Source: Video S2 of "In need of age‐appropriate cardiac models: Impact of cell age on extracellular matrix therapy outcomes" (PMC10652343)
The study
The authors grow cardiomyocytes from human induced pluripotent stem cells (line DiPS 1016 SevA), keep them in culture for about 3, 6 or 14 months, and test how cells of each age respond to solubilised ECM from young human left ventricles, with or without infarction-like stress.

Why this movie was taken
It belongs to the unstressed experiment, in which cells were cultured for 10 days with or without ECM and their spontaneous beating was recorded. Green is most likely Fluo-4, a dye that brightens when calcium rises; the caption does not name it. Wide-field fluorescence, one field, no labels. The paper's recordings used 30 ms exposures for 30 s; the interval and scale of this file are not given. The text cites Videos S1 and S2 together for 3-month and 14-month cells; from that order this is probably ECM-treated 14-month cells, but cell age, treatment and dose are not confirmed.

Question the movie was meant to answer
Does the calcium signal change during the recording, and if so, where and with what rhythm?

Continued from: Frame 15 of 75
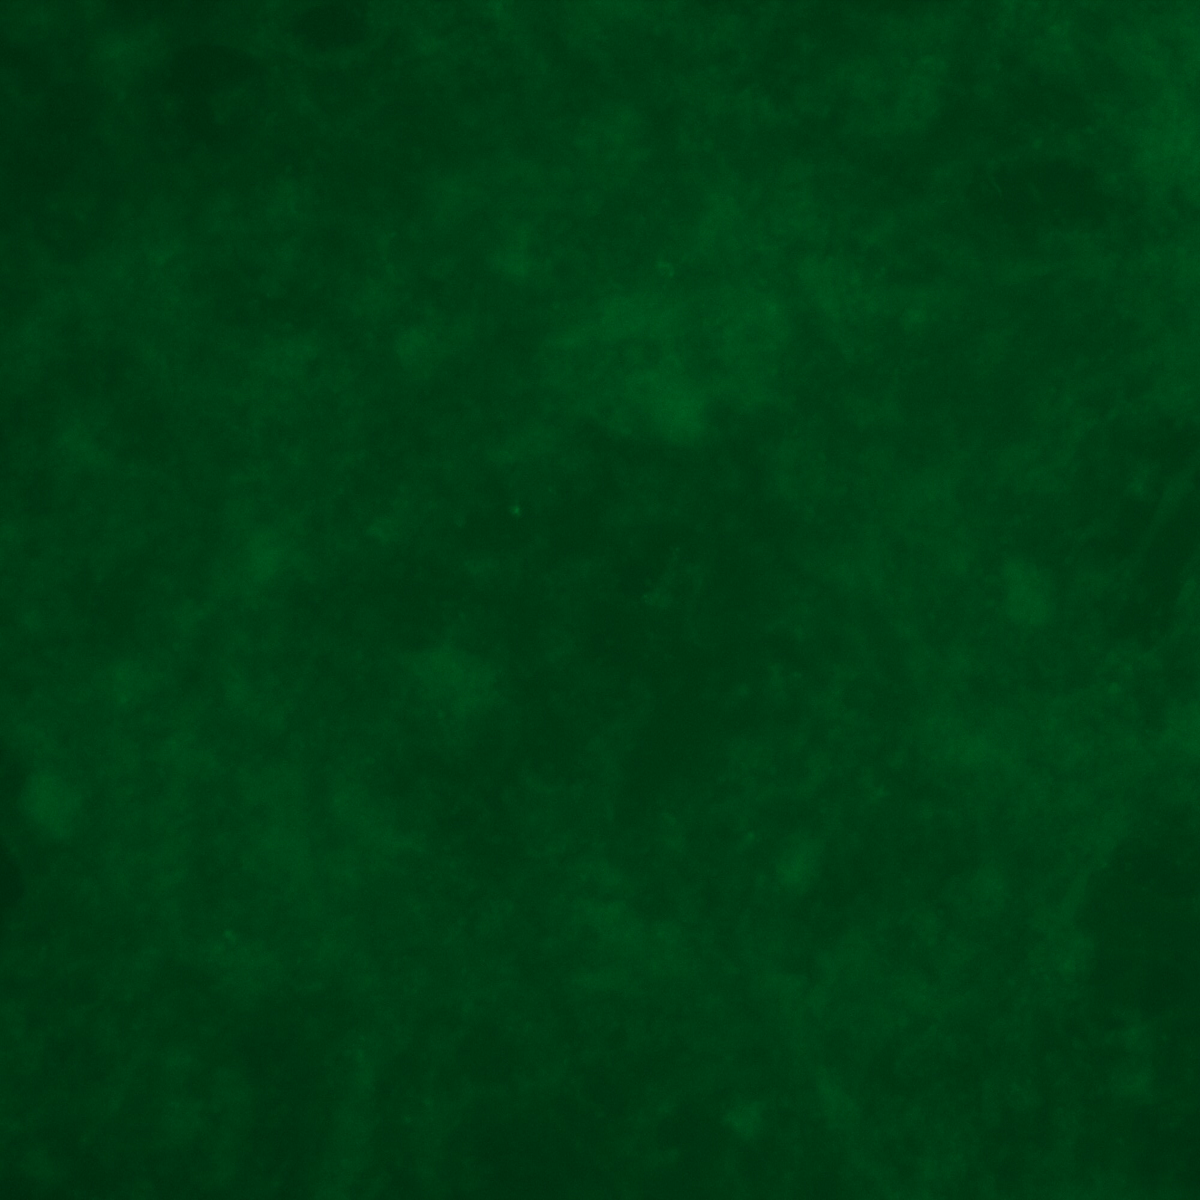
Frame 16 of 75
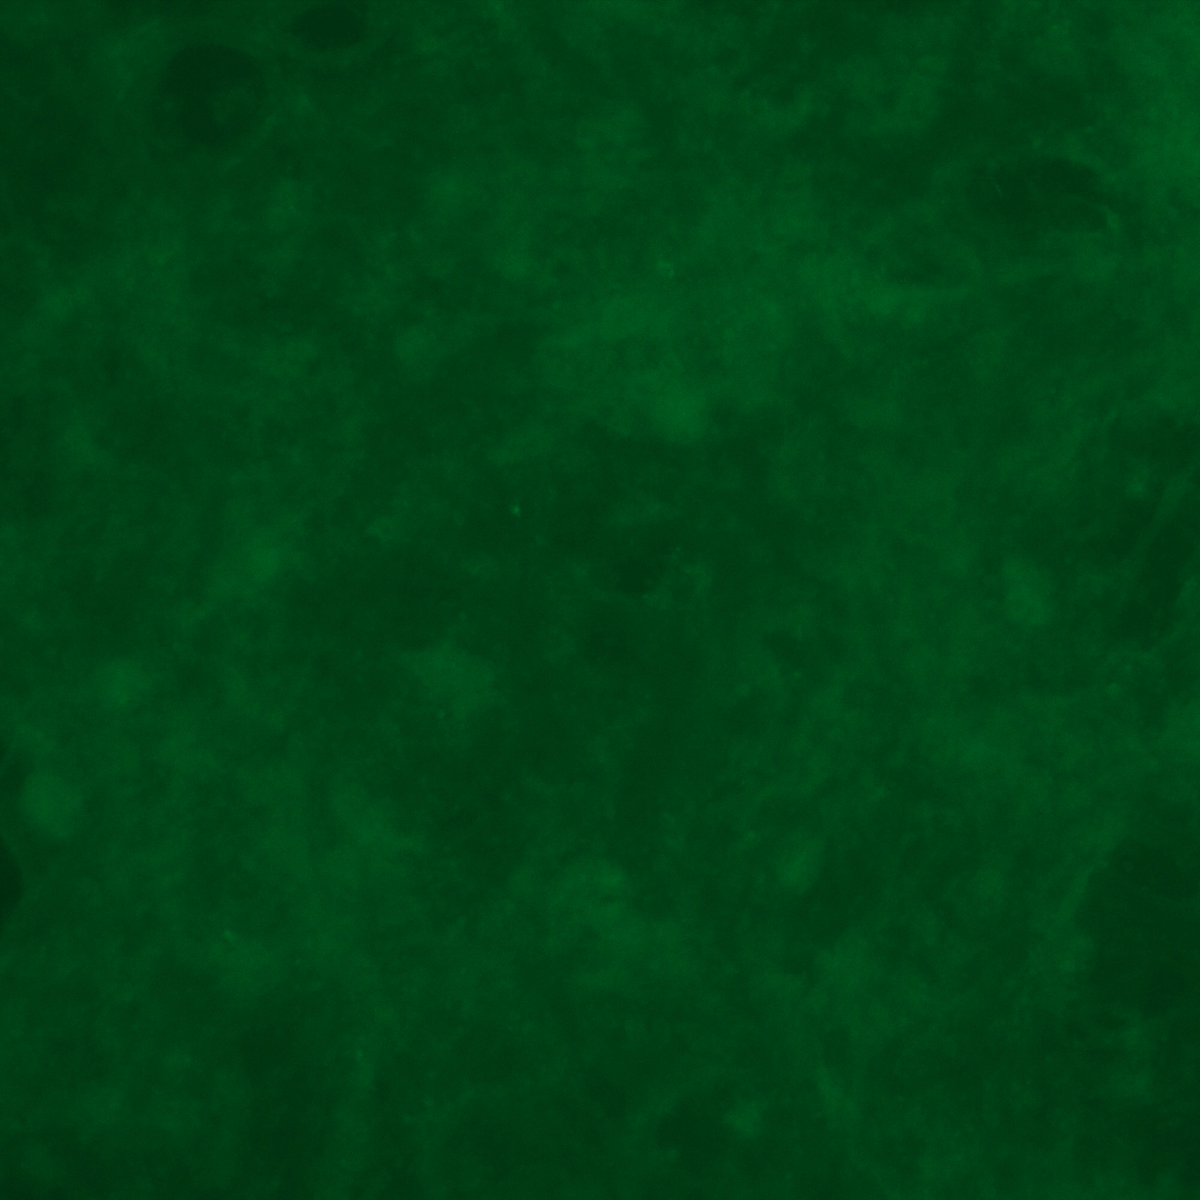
The sheet starts a fourth calcium transient, on time for the roughly regular rhythm I proposed. Between frames 15 and 16 the dye signal rises by about 9% across the field, most strongly in cells right of centre and toward the lower left, and no wavefront crosses. The cells therefore probably release sarcoplasmic reticulum calcium almost together again. The oval islands near the upper edge and the small central dark spot gain less than their neighbours and so regain their outlines, as in earlier beats. Fine structures have only begun to shift sideways, which again puts the start of contraction at or after the calcium rise; movement through the depth of the sheet cannot be measured here and might add slightly to the brightening.

The sampled rises are now four, five and four frames apart. One steady interval between about 4 and 4.7 frames would give this sequence, so irregular pacing is still not needed, though small beat-to-beat variation would be hidden. Such a rhythm predicts the next rise at frame 20 or 21. Frame 16 may not be the peak.

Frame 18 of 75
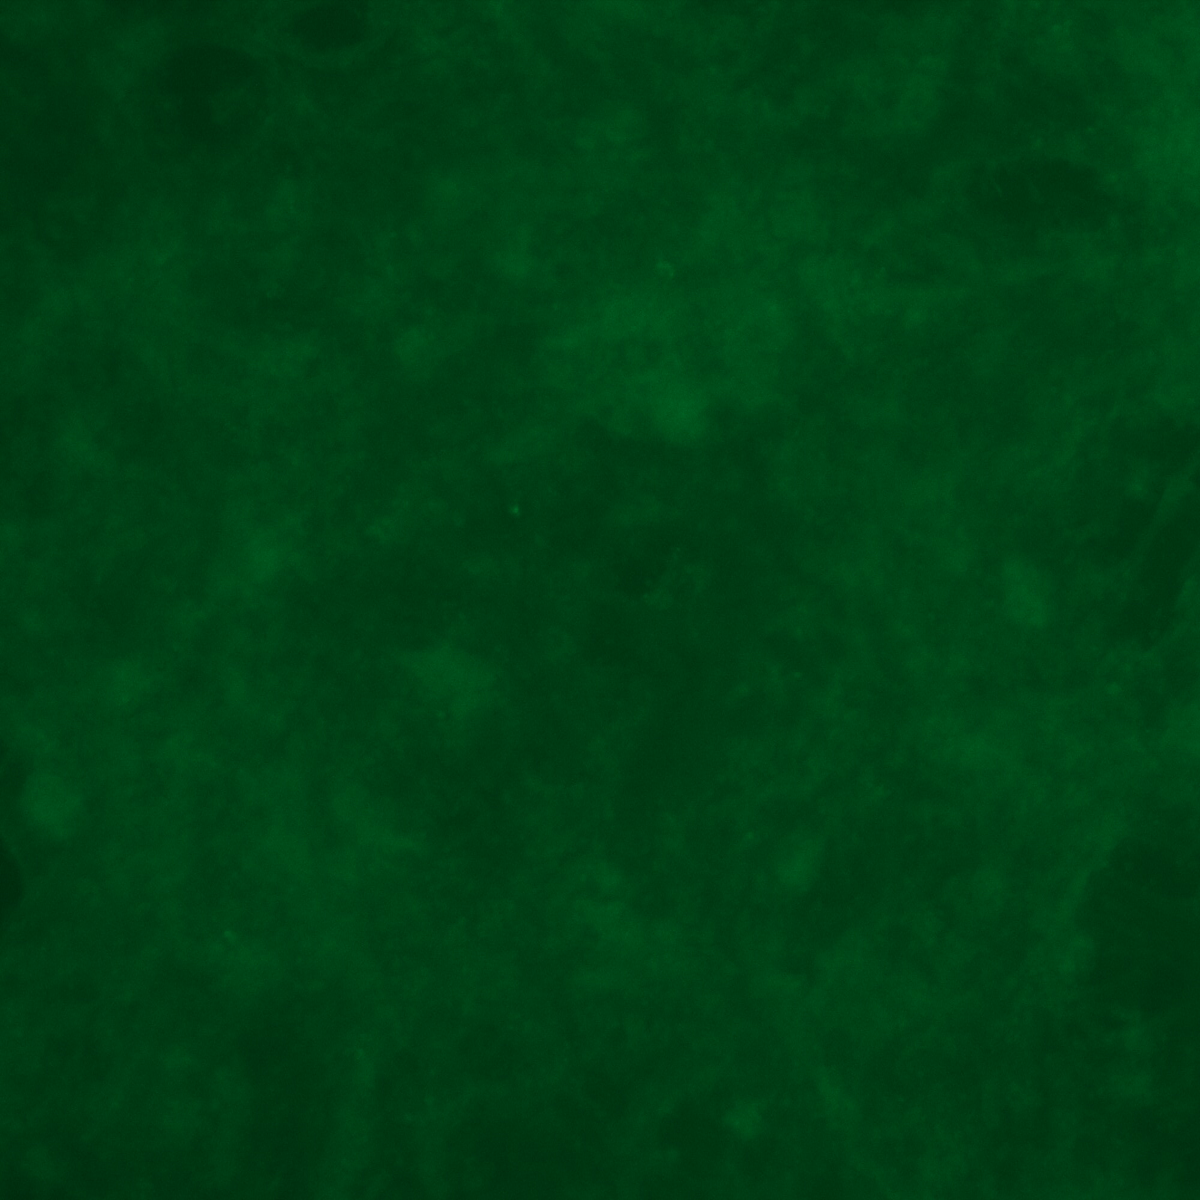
The sheet reaches its fourth calcium peak at frame 17 and is clearing calcium by frame 18. The dye signal rises by a further 1.5% from frame 16 to frame 17, then falls by about 5% by frame 18, most in the cells right of centre. The fixed bright patches lose slightly less in proportion, and no wavefront retreats.

Fine structures move further from frame 16 to frame 17 and stay almost as displaced at frame 18, so contraction again outlasts the calcium peak. The oval islands and the small central dark spot soften as the cells around them dim.

The beats now alternate at this sampling: the first and third were highest in their first bright frame, and the second and fourth climb for one more. A steady beat of about 4.5 frames would do this, because every other beat is then sampled about half a frame earlier in its cycle. The near-level pair of frames could be prolonged calcium elevation, slow dye unbinding, or two samples straddling a peak.

Such repeatability suggests steady release and removal, with no obvious failed or weaker beat, although coarse sampling could hide modest differences. The next rise, predicted at frame 20 or 21, has not begun.

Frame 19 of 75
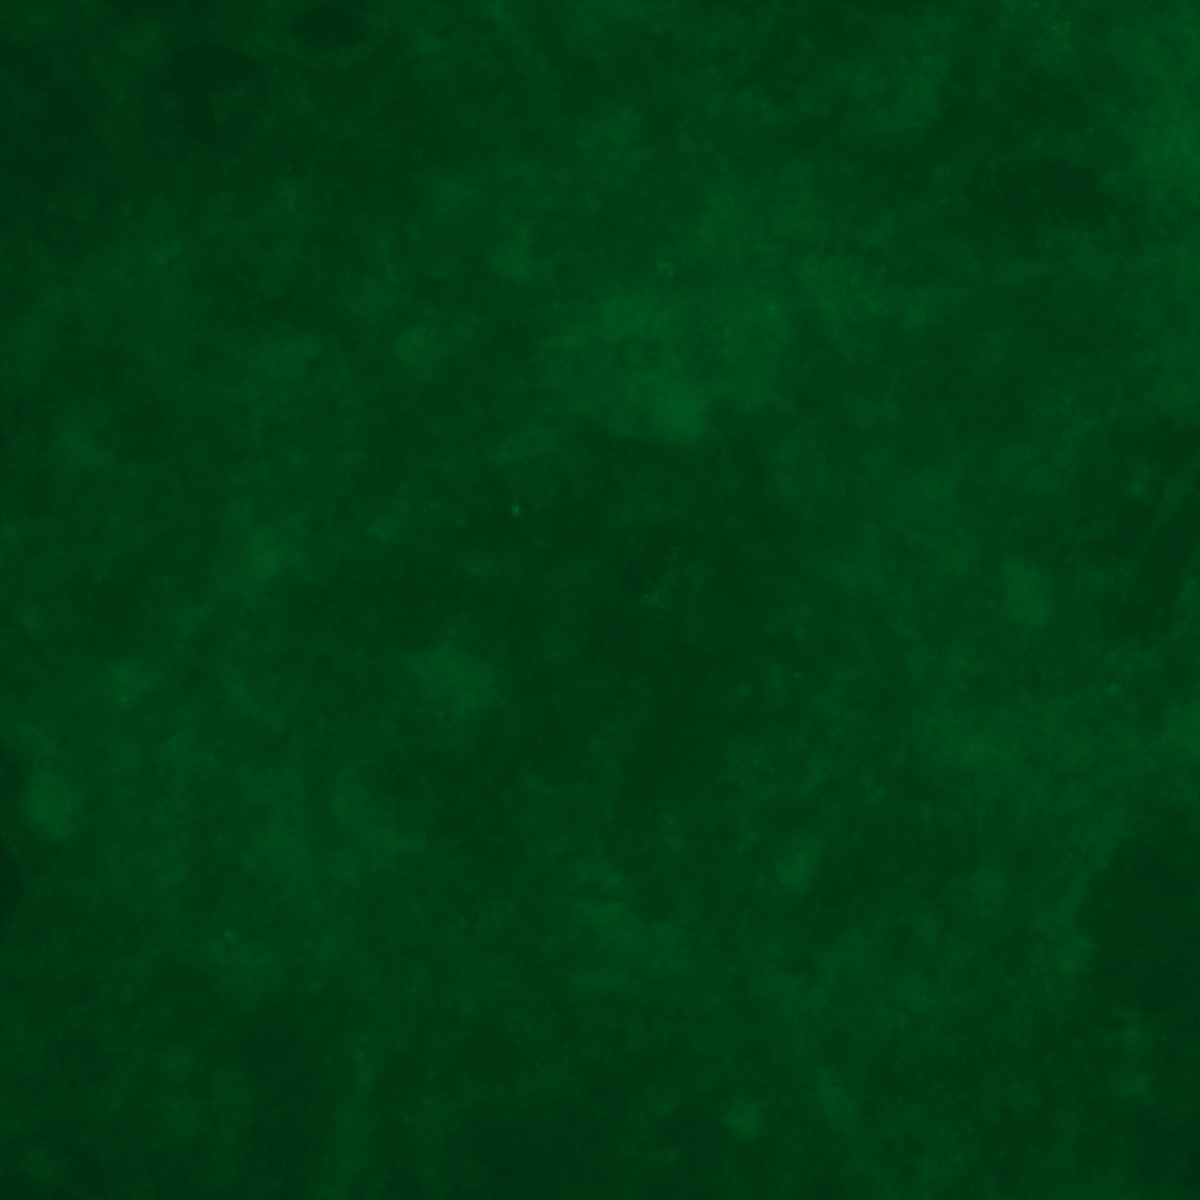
The sheet is completing its fourth recovery, with much of the remaining released calcium probably leaving the cytosol through SERCA and the sodium-calcium exchanger. The dye signal falls by about 4.5% from frame 18 to frame 19, across the whole field, and the fixed bright patches lose about as much as the cells around them. Most of the displacement of fine structures disappears in this step and the strands near the right edge soften, as at the same stage of the second and third beats, so the sheet has probably relaxed.

All four transients have now reached a similar low state three frames after their rise. With rises only four or five frames apart, removal seems to occupy most of each cycle, leaving the cells little time at a steady resting level. Whether calcium clears fully before each beat cannot be judged from uncalibrated brightness. No region re-brightens and no wave enters, so the rise predicted at frame 20 or 21 is still to be tested.

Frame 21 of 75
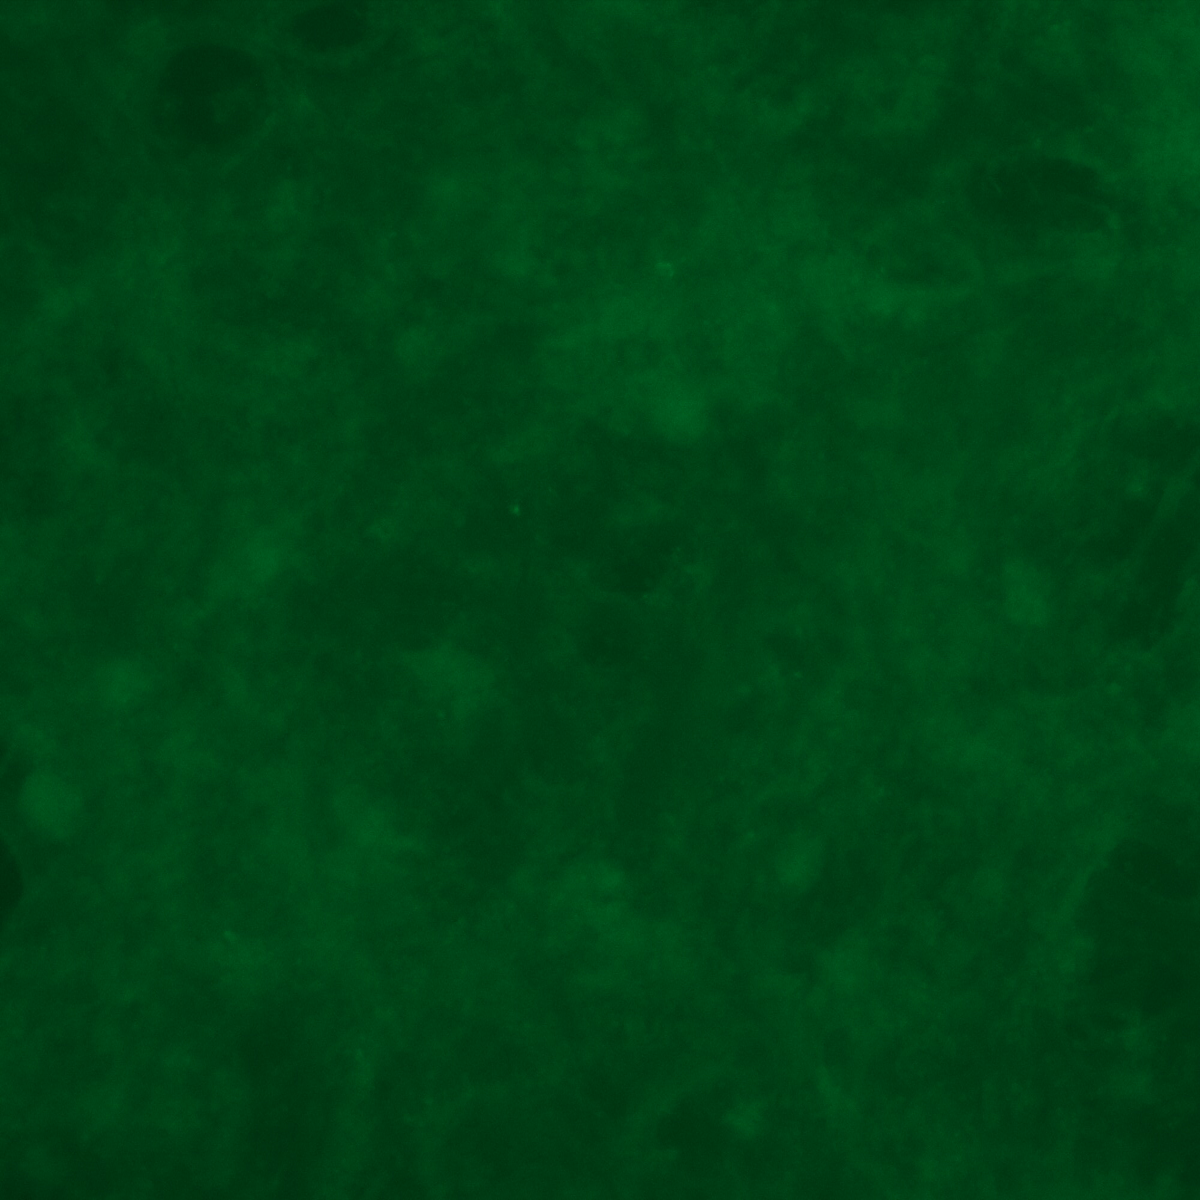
The sheet spends one more frame at low calcium, then starts a fifth transient at frame 21, within the predicted window. The dye signal falls by about 1.5% to frame 20, the same small step that came before the third beat, which supports the idea that removal continues until the next beat. The signal then rises by about 11% across the field within one interval, including between the fixed bright patches, and no wavefront crosses, consistent with well-coupled cells releasing sarcoplasmic reticulum calcium almost together.

The oval islands, the small central dark spot and the gap at the left edge regain crisp borders, and a fainter oval below the island in the upper right is outlined again, as in earlier beats. Most of this is probably contrast: the cells around these structures brighten more than the structures do.

The sampled rises are now four, five, four and five frames apart. A steady beat of about 4.3 to 4.7 frames explains this alternation without irregular pacing, and predicts the next rise at frame 25 or, less likely, 26.

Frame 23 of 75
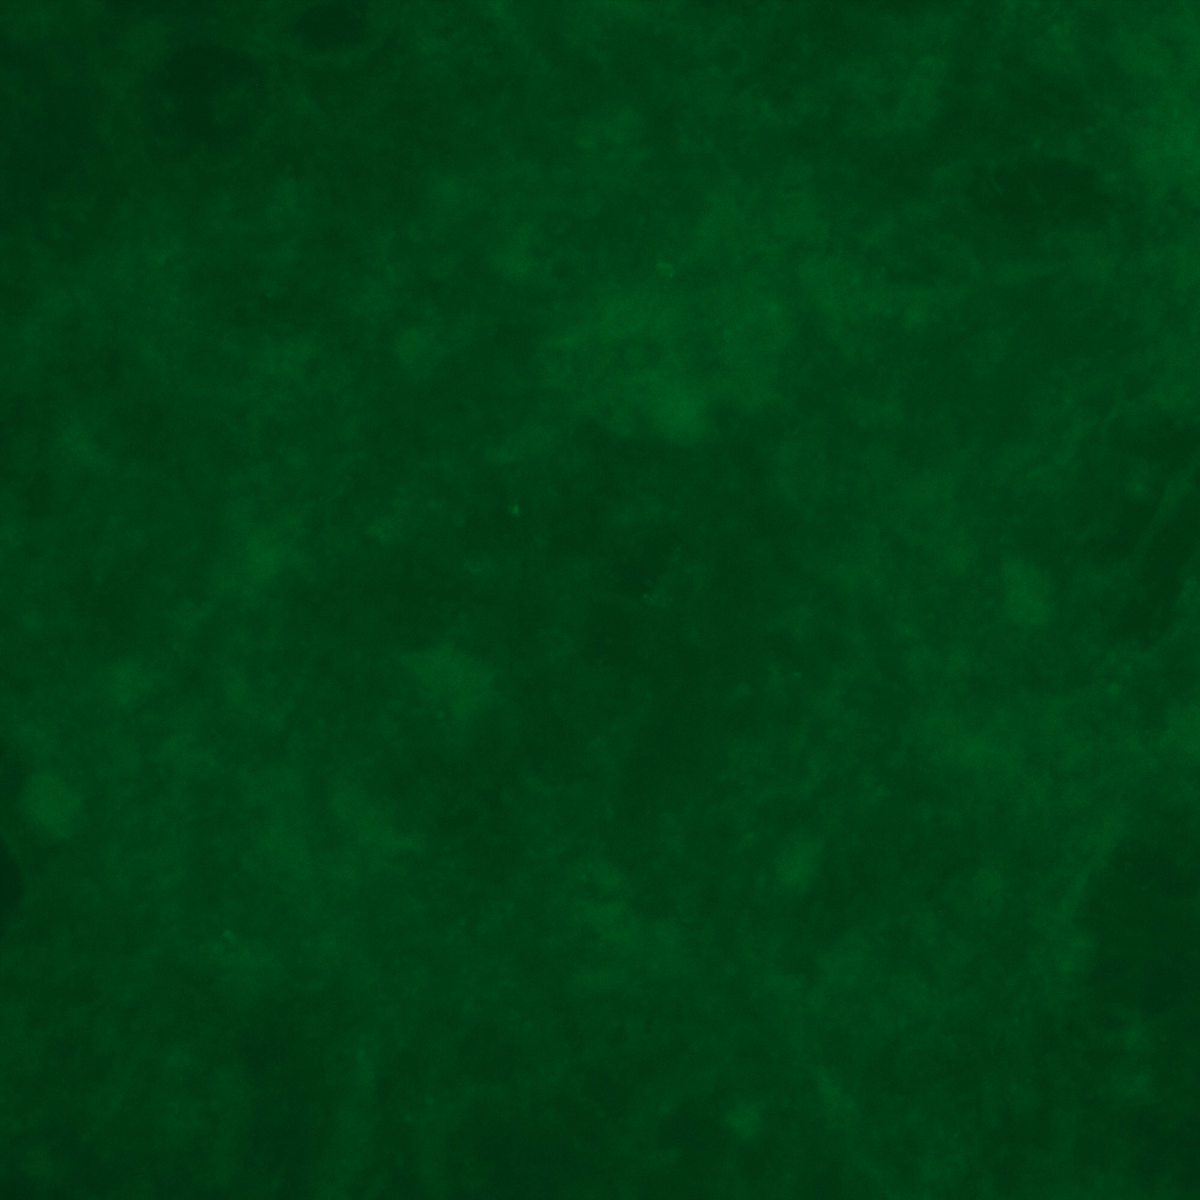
The sheet is clearing calcium after its fifth transient, in the same order as after the first and third. The dye signal slips by less than 1% from frame 21 to frame 22, then falls by about 5% by frame 23, most in the cells right of centre, while the fixed bright patches lose slightly less in proportion. Frame 21 was therefore at or near the sampled peak. No wavefront retreats, so the coupled cells still recover almost together, probably through SERCA and the sodium-calcium exchanger.

Fine structures are displaced most at frame 22, one frame after the rise, and are still partly displaced at frame 23, when about half of the rise is gone, so contraction again lags calcium. The large oval islands and the small central dark spot stay outlined at frame 22 and blur at frame 23. The faint oval in the upper right softens at frame 22 and is almost lost at frame 23. Their outlines follow the calcium signal of the cells around them more closely than they follow the movement, so these are probably areas that respond weakly, although a small focus change may add.

No sixth beat has begun; a rise at frame 25 or 26 remains the test.

